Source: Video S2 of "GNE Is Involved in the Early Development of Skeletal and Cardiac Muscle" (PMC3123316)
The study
GNE catalyses two key steps in making sialic acid. The authors compare wild-type and GNE knockout (GNE−/−) mouse ES cells as they differentiate in culture for up to 45 days. Cells form embryoid bodies in hanging drops, receive 1% DMSO from day 3 and are plated on gelatin at day 5, so "day 5+30" means 30 days after plating. Morphology and markers of neuronal, cardiac and skeletal muscle cells are followed.

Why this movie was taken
It records live regions with cardiac cells at a late time point, day 5+30; a companion video covers day 5+12. Two panels are side by side: left, "N - ES" (normal, GNE+/+); right, "KO - ES" (GNE−/−). It appears to be transmitted light microscopy of unstained cells, with no fluorescent marker, so the colour reports nothing specific. Magnification, scale, frame interval and playback speed are not given, and no clock is printed. The picture is dark at the end of the file.

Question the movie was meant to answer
Is there contractile movement in each culture at this age, and how do its rate and extent compare between the two genotypes?

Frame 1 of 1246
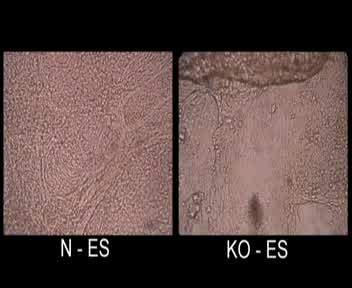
Thirty days after plating, both cultures are mixed outgrowths of embryoid bodies, in which ES cells have given rise to several lineages, including cardiac cells. In other ES cultures, such cardiomyocytes beat without nerves: they depolarise spontaneously, calcium enters and is released from internal stores, sarcomeres shorten, and gap junctions carry the impulse to neighbours so that a patch contracts together. Non-muscle cells attached to the patch are tugged passively. GNE supplies sialic acid for surface glycoproteins, including ion channels and adhesion molecules, so its loss could alter excitability or attachment, although knockout cells may salvage some sialic acid from serum. The movie asks whether each culture contracts, how fast and how widely.

The wild-type cells form a nearly confluent sheet, elongated and aligned in swirls and parallel bundles, which should couple them mechanically. The knockout field is uneven: a thick, dense tissue mass, probably an embryoid body remnant or multilayered aggregate, borders a thinner outgrowth with strands, rounded cells and smooth areas where few cells can be resolved. The blurred dark body may be out-of-focus tissue or debris. These are single fields, so the contrast need not reflect genotype. Without markers, shape cannot identify cardiomyocytes, and one still cannot show beating.

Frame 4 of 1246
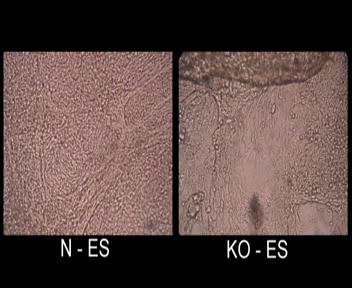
Neither culture visibly contracts over these three frames. In the knockout, the edge of the dense tissue mass, the curved strand beneath it and the lone spindle-shaped cell keep their positions, and the wild-type swirls and bundles show no clear shortening. This does not mean the cells are non-contractile. The interval is probably only a fraction of a second, though the frame rate is not given, and beating cardiomyocytes relax between contractions while calcium is pumped back into stores and out of the cell. So few frames could easily fall within one such pause.

One earlier reading needs correcting: much of the smooth knockout area looked empty because of video compression. It now shows fine, elongated texture, suggesting that thin, flattened cells or matrix cover much of the gap between the denser regions. If these are attached cells, they could transmit a pull from contracting neighbours, but their identity remains unknown.

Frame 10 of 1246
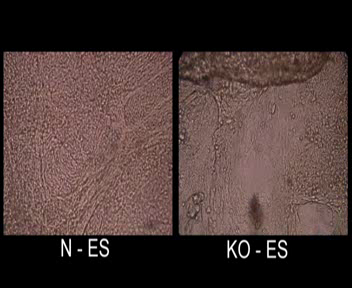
Neither culture shows a resolvable contraction over these six frames. In the wild-type sheet, the diagonal bundle of aligned cells keeps its course and spacing, with no clear shortening or shear against the swirl beside it. Faint local changes in its texture are no larger than compression flicker. In the knockout, the edge of the dense mass, the strand beneath it and the scattered rounded cells also stay in place. Both panels darken together, which reflects the recording or editing rather than a response of two separate cultures.

Any cardiomyocytes here could still be in diastole, with cytosolic calcium low and their sarcomeres relaxed, or their shortening could be too weak to displace the surrounding tissue detectably. Quiescent or non-muscle regions would look the same. The stillness therefore gives no evidence yet of a difference in beating between genotypes.

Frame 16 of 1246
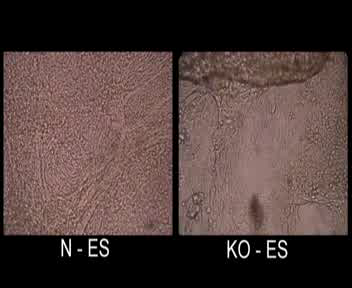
Neither culture shows a contraction that can be trusted over these six frames. In the knockout, the rounded-cell cluster, the spindle-shaped cell and the strand below the dense mass keep their positions. The wild-type swirl and diagonal bundle also hold their course, without shortening or shear. The fine texture of the thin knockout outgrowth fades abruptly while its larger structures stay put; this is a compression refresh, not cells detaching or flattening.

The margin of the dense knockout mass may bulge very slightly toward the outgrowth, but the difference appears with that loss of detail, so I would not call it a beat. If cardiomyocytes inside the mass were shortening, the margin should return as they relax and then repeat the movement, probably tugging the attached strand with it. Until such a cycle appears, resting cardiomyocytes and non-contractile tissue remain indistinguishable in both genotypes.

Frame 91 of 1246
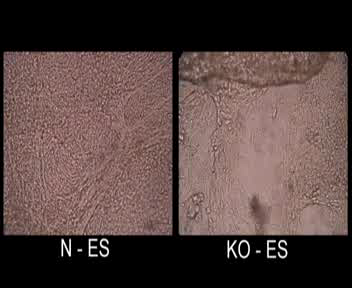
The wild-type sheet beats twice over these 75 frames, with peaks near frames 28 and 70. Aligned cells beside the swirl jump together, by only a fraction of a cell's width, and relax within about 15 frames, while the swirl's centre barely moves. Fast onset, return and repetition at 42 frames are what coupled, spontaneously firing cardiomyocytes should produce: calcium rises through the patch, sarcomeres shorten, and attached cells are tugged. Cell type is still inferred, and much of the moving tissue may be carried passively.

The knockout layer moves too, but slowly. The strand-bearing outgrowth creeps away from the dense mass, and the spindle-shaped cell is carried away from it by about a third of its own length along with the sheet around it. With no return yet, this could be a slow pull from outside the field, tissue lengthening as it relaxes, or creep.

The blurred dark body gradually appears to tilt, its lower end spreading away from a fixed core. That one-way change suits loose, out-of-focus material better than a beating cluster.

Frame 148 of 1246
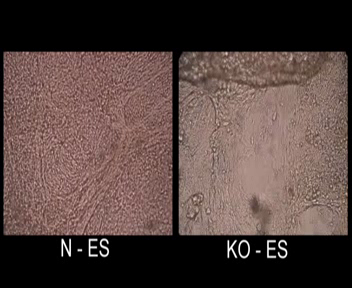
The wild-type sheet beats once more, near frame 112, on the same 42-frame schedule, so its pacemaking is regular. The cells beside the swirl shorten or are tugged together and are back at rest well before the interval ends.

The knockout layer keeps deforming slowly in one direction. The strand-bearing outgrowth moves farther outward, the dense mass's margin slides slightly with it, and the spindle-shaped cell has now been carried more than half its own length away from the mass. The packed rounded cells and the arched border around the smooth, cell-poor opening also shift away from the mass, so this free edge is under changing load. Because the lower cell cluster moves far less than the outgrowth above it, this is strain within the tissue rather than movement of the dish. Slow active tension and slow relaxation would both look like this until the tissue turns back.

The dark core stays put while a paler blurred part slides off beside it, which fits loose debris or dead cells. Fine texture returns around the smooth centre, again supporting a thin layer of cells or matrix there.

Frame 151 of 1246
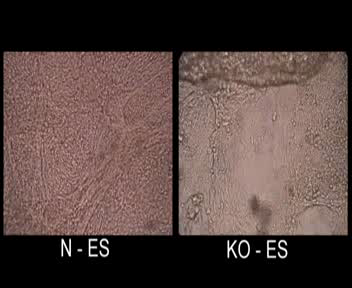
The wild-type sheet contracts within these three frames. It is at rest at the start and close to full displacement at the end, so the twitch is nearly complete in a small part of its 42-frame cycle. The cells beside the swirl and those farther along the sheet jump together, as expected when gap junctions spread an impulse faster than this sampling can resolve, followed by calcium release and sarcomere shortening. The shift is only a fraction of a cell's width, and the swirl's centre stays nearly still.

The knockout outgrowth, by contrast, barely changes: its strand, the spindle-shaped cell and the dense mass's margin remain displaced where the slow movement has carried them. Its tissue therefore moves on a far longer time scale than the wild-type twitch. Thin cells or matrix in the gap lose fine texture in blocks, an effect of compression rather than detachment or a change in cell shape.

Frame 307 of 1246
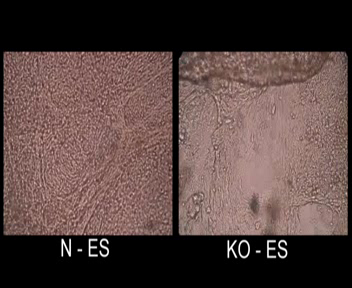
Both cultures contract rhythmically or cyclically here, on very different schedules. The wild-type sheet beats at about 42-frame intervals, with peaks near frames 154, 196, 235 and 277, each a small, fast jump and return.

The knockout completes its first full cycle. Near frame 172 the strand-bearing outgrowth turns back and moves toward the dense mass and the centre of the field, finishing about 50 frames later, while the rounded-cell sheet moves up toward the mass. These movements converge, so the tissue between them shortens; that is probably the contraction. The layer then holds for tens of frames before slowly lengthening again. The spindle-shaped cell returns by more than half its length with the surrounding sheet, so it is carried by attached tissue rather than floating. Such a slow pull could come from smooth-muscle-like cells, from cardiac tissue working against a heavy load, or from a clip played slowly. The reverse reading, a slow pull from outside followed by recoil, remains possible.

Separately, blurred pale material leaves the fixed dark core at a steady pace and a second blurred patch enters at the outer edge. It does not follow the tissue's cycle, so it is probably debris or dead cells carried above the layer.

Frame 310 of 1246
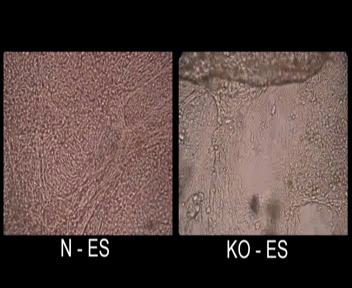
Both cultures are between contractions over these three frames. The wild-type sheet is in the rest part of its cycle: the cells beside the swirl hold the position they relaxed to after the last twitch, with calcium presumably low and sarcomeres relaxed. About 30 frames have passed since the last peak, so on a 42-frame rhythm the next one is still to come.

The knockout layer is early in its slow outward return. The strand has moved slightly away from where the last pull left it, but the change within this interval is too small to see, and the spindle-shaped cell, the dense mass's margin and the arched border appear still. The paler blurred body beside the dark core looks denser and more uniform without clearly travelling. Because the knockout panel changes tint and fine detail at the same time, probably through compression, I would not read this as movement or as a change in the cells.

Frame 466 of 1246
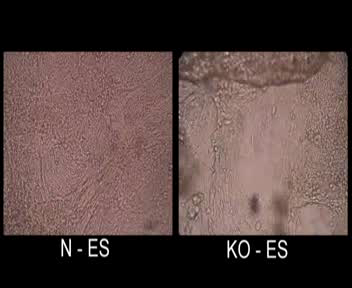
The wild-type sheet beats four times here, near frames 316, 358, 400 and 442. The 42-frame spacing is unchanged, so a stable pacemaker is driving the coupled patch.

The knockout tissue goes through most of a second slow cycle. The strand-bearing outgrowth lengthens away from the dense mass until about frame 430, slightly farther than in the first cycle, then is pulled back and has covered most of the distance by the end. The pull is much quicker than the lengthening, which fits active shortening followed by slow relaxation, though elastic recoil could give the same shape. The margin of the mass slides along with the strand, so the force reaches the thick tissue. The rounded-cell sheet moves less than in the first cycle, so this part of the layer is not loaded equally each time. The spindle-shaped cell is carried out and back by about a third of its length, as an attached cell would be.

Loose material keeps drifting steadily over this moving layer: the paler body edges farther from the dark core and the outer patch spreads inward.

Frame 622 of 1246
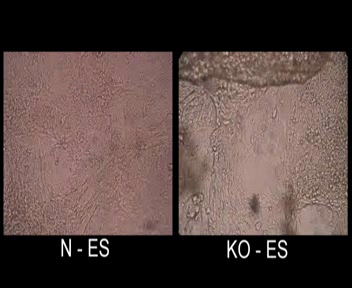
The wild-type sheet keeps beating on schedule, near frames 484, 522, 562 and 604, although its fine texture fades in patches through compression and the small shifts become harder to see.

In the knockout, the second pull finishes by about frame 481 and the strand-bearing outgrowth stays drawn in until roughly frame 545 before it lengthens again. The rounded-cell sheet does not wait for it: it starts moving away from the dense mass around frame 490, while the strand is still held. This difference in timing suggests at least two territories with separate sources of force, or unequal mechanical coupling between them. The spindle-shaped cell follows the sheet it sits in and is again displaced by about a third of its length.

The blurred patch at the outer edge advances inward and the paler body moves away from the dark core to reach the arched border. Neither pauses or reverses with the tissue, which supports debris or dead cells carried by the medium. Restored detail shows aligned, elongated texture and small round profiles across much of the knockout gap, strengthening the case for a thin cell layer there. The centre remains unresolved.

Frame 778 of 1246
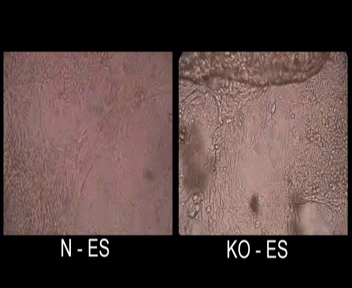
The wild-type culture beats near frames 646 and 688, and then its whole sheet also starts to slide as one rigid field from about frame 706. The diagonal bundle, the cells at the outer edge and the blurred dark spot shift together in two bursts without return, carrying the small ring-shaped cell out of its earlier place. A uniform shift fits the stage being moved, probably to survey another region. The beat continues underneath: during the slide, the cells beside the swirl still jump relative to the rest of the sheet near frames 730 and 771, so the mechanical disturbance does not stop the pacemaker.

The knockout tissue makes its third pull. The strand-bearing outgrowth lengthens until about frame 682, is drawn back toward the mass by about 736, and is then held. The rounded-cell sheet and the spindle-shaped cell return at the same time, the latter by roughly a third of its length or more. The paler loose body passes over the arched border into the cell-poor opening at its usual steady pace; it does not follow the tissue below, so it is probably suspended above it.

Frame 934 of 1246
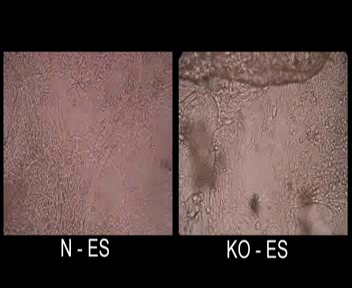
The wild-type sheet beats throughout, while its larger displacement is imposed from outside. The tissue finishes its slide along one axis by about frame 795, stays in place for roughly 100 frames, then slides at right angles to that. Two straight, perpendicular moves fit an operator turning the stage controls. During the pause the newly framed tissue twitches and returns near frames 814 and 856, and another beat starts near 897 as the second move begins. The interval stays about 42 frames, so the same rhythm drives this region. Returning detail shows crowded, aligned cells, whose identity remains unknown.

In the knockout, the strand-bearing outgrowth lengthens again until about frame 898 and is then pulled toward the dense mass, nearly completing the movement by the end. The rounded-cell sheet moves the opposite way, away from the mass, during this pull. The two parts of the layer are now out of phase, so one uniform contraction of the mass cannot explain both; separate contractile areas pulling on a shared layer is one possibility. Loose material continues its steady one-way drift over them, and the outer patch thins unevenly.

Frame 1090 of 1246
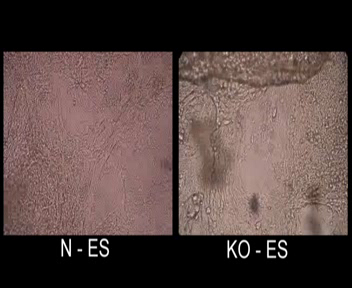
The wild-type sheet is no longer being moved, and its own contractions are easy to separate: it beats near frames 937, 979, 1021 and 1063. Cells to one side of the star-like cluster shift together by a fraction of a cell's width and return, while tissue beyond the diagonal bundle moves much less. The 42-frame interval matches that before the slides, so the rhythm has been steady across both regions.

In the knockout, the fourth pull is completed near frame 945. The strand-bearing outgrowth is held for tens of frames and then slowly lengthens away from the dense mass again, but the next inward pull does not come within the interval. The previous one began after a shorter wait than the first two repeats, so this slow cycle is less regular than the wild-type beat.

The blurred patch drifts across a beaded strand that remains sharp within it, so patch and strand lie at different heights, as expected for debris or dead cells suspended above the layer. The paler body likewise moves farther across the cell-poor opening. Contractile behaviour now clearly differs between these two fields, although one field per genotype cannot show that GNE loss is the cause.

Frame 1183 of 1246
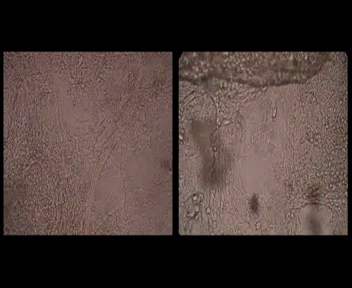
The wild-type sheet is still live and beating, with peaks near frames 1105 and 1147 at the usual 42-frame interval. The cells beside the diagonal bundle and star-like cluster make the same small, fast jump and return, and rest again by the end. Its beat has therefore persisted from early in the movie into the beginning of the fade.

The knockout panel is a held final image, so its cells are not being observed. The outgrowth stops partway through its slow lengthening, and the blurred patch over the beaded strand and the paler body in the cell-poor opening stop at the same time, after drifting steadily until then. Attached tissue and suspended debris have different reasons to move and would not halt together in the culture. This stillness is not a loss of contraction. It also shows that the two panels are separate clips joined side by side, so they need not have been recorded or played at the same speed, which matters when their rates are compared.

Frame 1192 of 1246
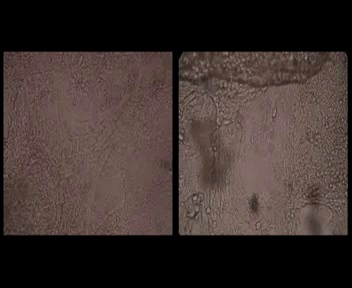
The wild-type sheet contracts as the movie fades. It is at rest at the start, begins to shift about three frames later, peaks near frame 1189 and is still close to fully displaced at the end. This comes 42 frames after the previous beat, so the pacemaker has kept time. The darkening is an edit shared by both panels and is not a response of the cells.

The knockout panel remains a held image. The dense mass's margin, the beaded strand, the rounded-cell cluster and the arched border stay fixed, and so does the loose material over them. Its stillness says nothing about whether those cells are contracting, so only the wild-type side still carries information.

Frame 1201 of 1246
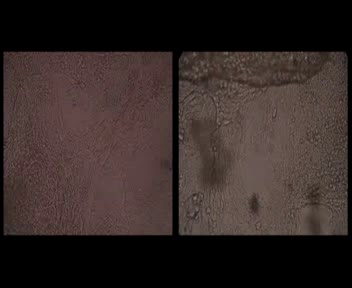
The wild-type sheet relaxes over these nine frames. The cells beside the star-like cluster and diagonal bundle return from near-full displacement to their rest position, as expected when calcium is pumped back into stores and out of the cell and the sarcomeres lengthen. The return takes longer than the contraction before it, the usual asymmetry of a muscle twitch. The diagonal bundle becomes hard to follow only because fine detail is lost as the movie fades out; this is not cells flattening or detaching.

The knockout panel is still a held image, so the fixed arched border, rounded-cell cluster, dense mass and debris do not show that its tissue has stopped moving. The fade makes small wild-type twitches harder to see but has not yet hidden them.

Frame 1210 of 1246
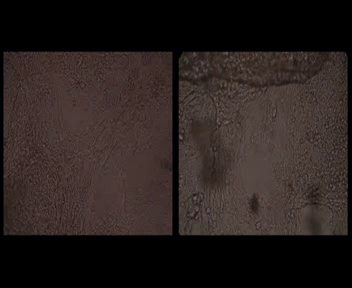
The wild-type sheet rests between beats over these nine frames. Its diagonal bundle becomes traceable again beside the star-like cluster, along the course it holds at rest, so the cells had not detached; only image detail had been lost. This is the quiet part of the cycle, in which pacemaking cells probably drift back toward threshold while calcium stays low.

The knockout panel remains a held image. The margin of the dense mass, the beaded strand, the rounded-cell cluster and the suspended debris stay fixed because the image does, and nothing can be said about contraction there. Both panels keep dimming together as the movie fades out.

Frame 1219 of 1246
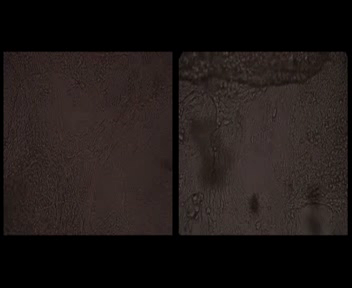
The wild-type sheet is still in the rest phase of its cycle over these nine frames. The star-like cluster and the diagonal bundle hold their places, about 30 frames after the last beat, so on a 42-frame rhythm no contraction is due yet. Their outlines weaken as the movie fades out; the cells have not thinned or detached.

The wild-type sheet loses legibility sooner because its cells are finely textured and low in contrast, whereas the thick knockout mass remains easy to follow. That clarity is no help, because the knockout panel is a held image: its rounded-cell cluster, beaded strand, spindle-shaped cell and suspended debris cannot move whatever the cells were doing. The two fields no longer offer a comparison.

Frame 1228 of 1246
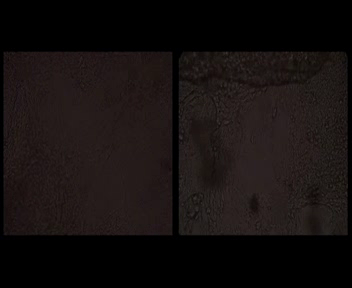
The wild-type sheet starts another beat at the end of these nine frames, just before it becomes too dark to follow. It rests until about frame 1225 and is clearly shifting by 1228, when the next beat is due. The movement is a small collective displacement, readable only by comparing many places in the sheet; by eye, the diagonal bundle survives as a short trace and the star-like cluster is barely discernible. The fade has removed their contrast, so this is not cells detaching or dying.

The knockout panel is still a held image, with the dense mass, beaded strand, spindle-shaped cell, rounded-cell cluster and debris fixed. Whether its tissue went on cycling cannot be known.

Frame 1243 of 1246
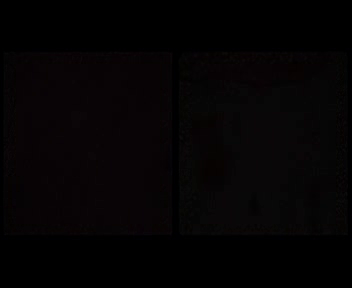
The wild-type sheet reaches the peak of one more beat near frame 1231 and begins to relax before the movie fades almost to black. By the end no cell outline survives there, and its contraction can no longer be followed. In the held knockout image only the margin of the dense mass, the fixed dark core and traces of the suspended debris remain. The vanished structures were lost to the fade and compression, not to cells detaching or dying.

The movie has therefore shown movement in both cultures: about 30 small, regular wild-type beats, roughly 42 frames apart, and four larger, slower knockout pulls, some 216 to 258 frames apart, before its image was held. The clear extra movements were debris drifting over the knockout layer and stage movement beneath the wild-type sheet. These fields differ in rate and extent, but single fields, unknown scale and possibly unequal clip speeds prevent the difference from being assigned to GNE loss.

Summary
Both cultures move at day 5+30. Cardiomyocytes in ES cultures can beat without nerves: they depolarise spontaneously, calcium rises, sarcomeres shorten and gap junctions spread the impulse. The wild-type sheet behaves this way, making about 30 fast twitches from frame 28 to 1231, roughly 42 frames apart, each moving cells by a fraction of their width and returning. The cells beside the swirl move most and the swirl's centre least. Two stage moves (about 706 to 795 and 893 to 920) do not stop the rhythm. The knockout layer cycles slowly. Its strand-bearing outgrowth creeps away from the dense mass, then is drawn back in about 40 to 55 frames, starting near 172, 430, 682 and 898. Movements converge during the pull, which is probably the contraction, although slow pulling from outside followed by recoil is possible. Loose material, probably debris or dead cells, drifts steadily over it. The knockout panel is a held image from about 1087, while the wild type beats on into the fade. Real times are unknown.

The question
Both fields contain contractile-like movement, but with different rate and extent. The wild-type interval is about 42 frames; the knockout intervals are 258, 252 and 216 frames, about six times longer and less regular. Knockout tissue moves up to several times farther on screen, carrying the spindle-shaped cell by about a third to more than half its length, but the scales may differ. In the companion day 5+12 movie, both genotypes twitch about every 24 to 26 frames, so the large contrast belongs to these later fields. It need not reflect GNE loss. There is one field per genotype, the panels are separate clips that may play at different speeds, and nothing identifies the cells. Within the live knockout footage, frames three apart always differ, so simple long frame repeats do not explain its slowness; smoothed slow motion could. Original files with their frame rates, many fields, and cardiac and smooth muscle markers would settle it.

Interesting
First, the knockout cycle has a quick inward pull, a hold and a long return, unlike a brief cardiac twitch. It might be smooth-muscle-like: chick gut-muscle organoids contract at median intervals of 13 to 20 seconds (PMC12373395). Cardiac tissue pulling a heavy load, or a slowed clip, would also fit. Confidence in the movement is high, in its source low. Calcium imaging with cardiac troponin and smooth muscle actin staining would test it.

Second, the knockout layer is not driven as one unit. The rounded-cell sheet and arched border follow the strand-bearing outgrowth in the first cycle but move while it is held near 490, and the opposite way near 905 to 934. Two contractile areas pulling on a shared layer is a moderate-confidence guess; cutting between them, or calcium mapping, would test it.

Third, wild-type cells form swirls and bundles that beat as a sheet, whereas the knockout field is a thick mass beside thin outgrowth. Other work found smaller embryoid bodies from GNE-deficient ES cells in serum-containing medium (PMC3821630), so adhesion or growth could contribute, but so could plating density and choice of region. Blinded mapping of many fields, with GNE re-expression or sialic acid precursor (ManNAc) rescue, would test it.

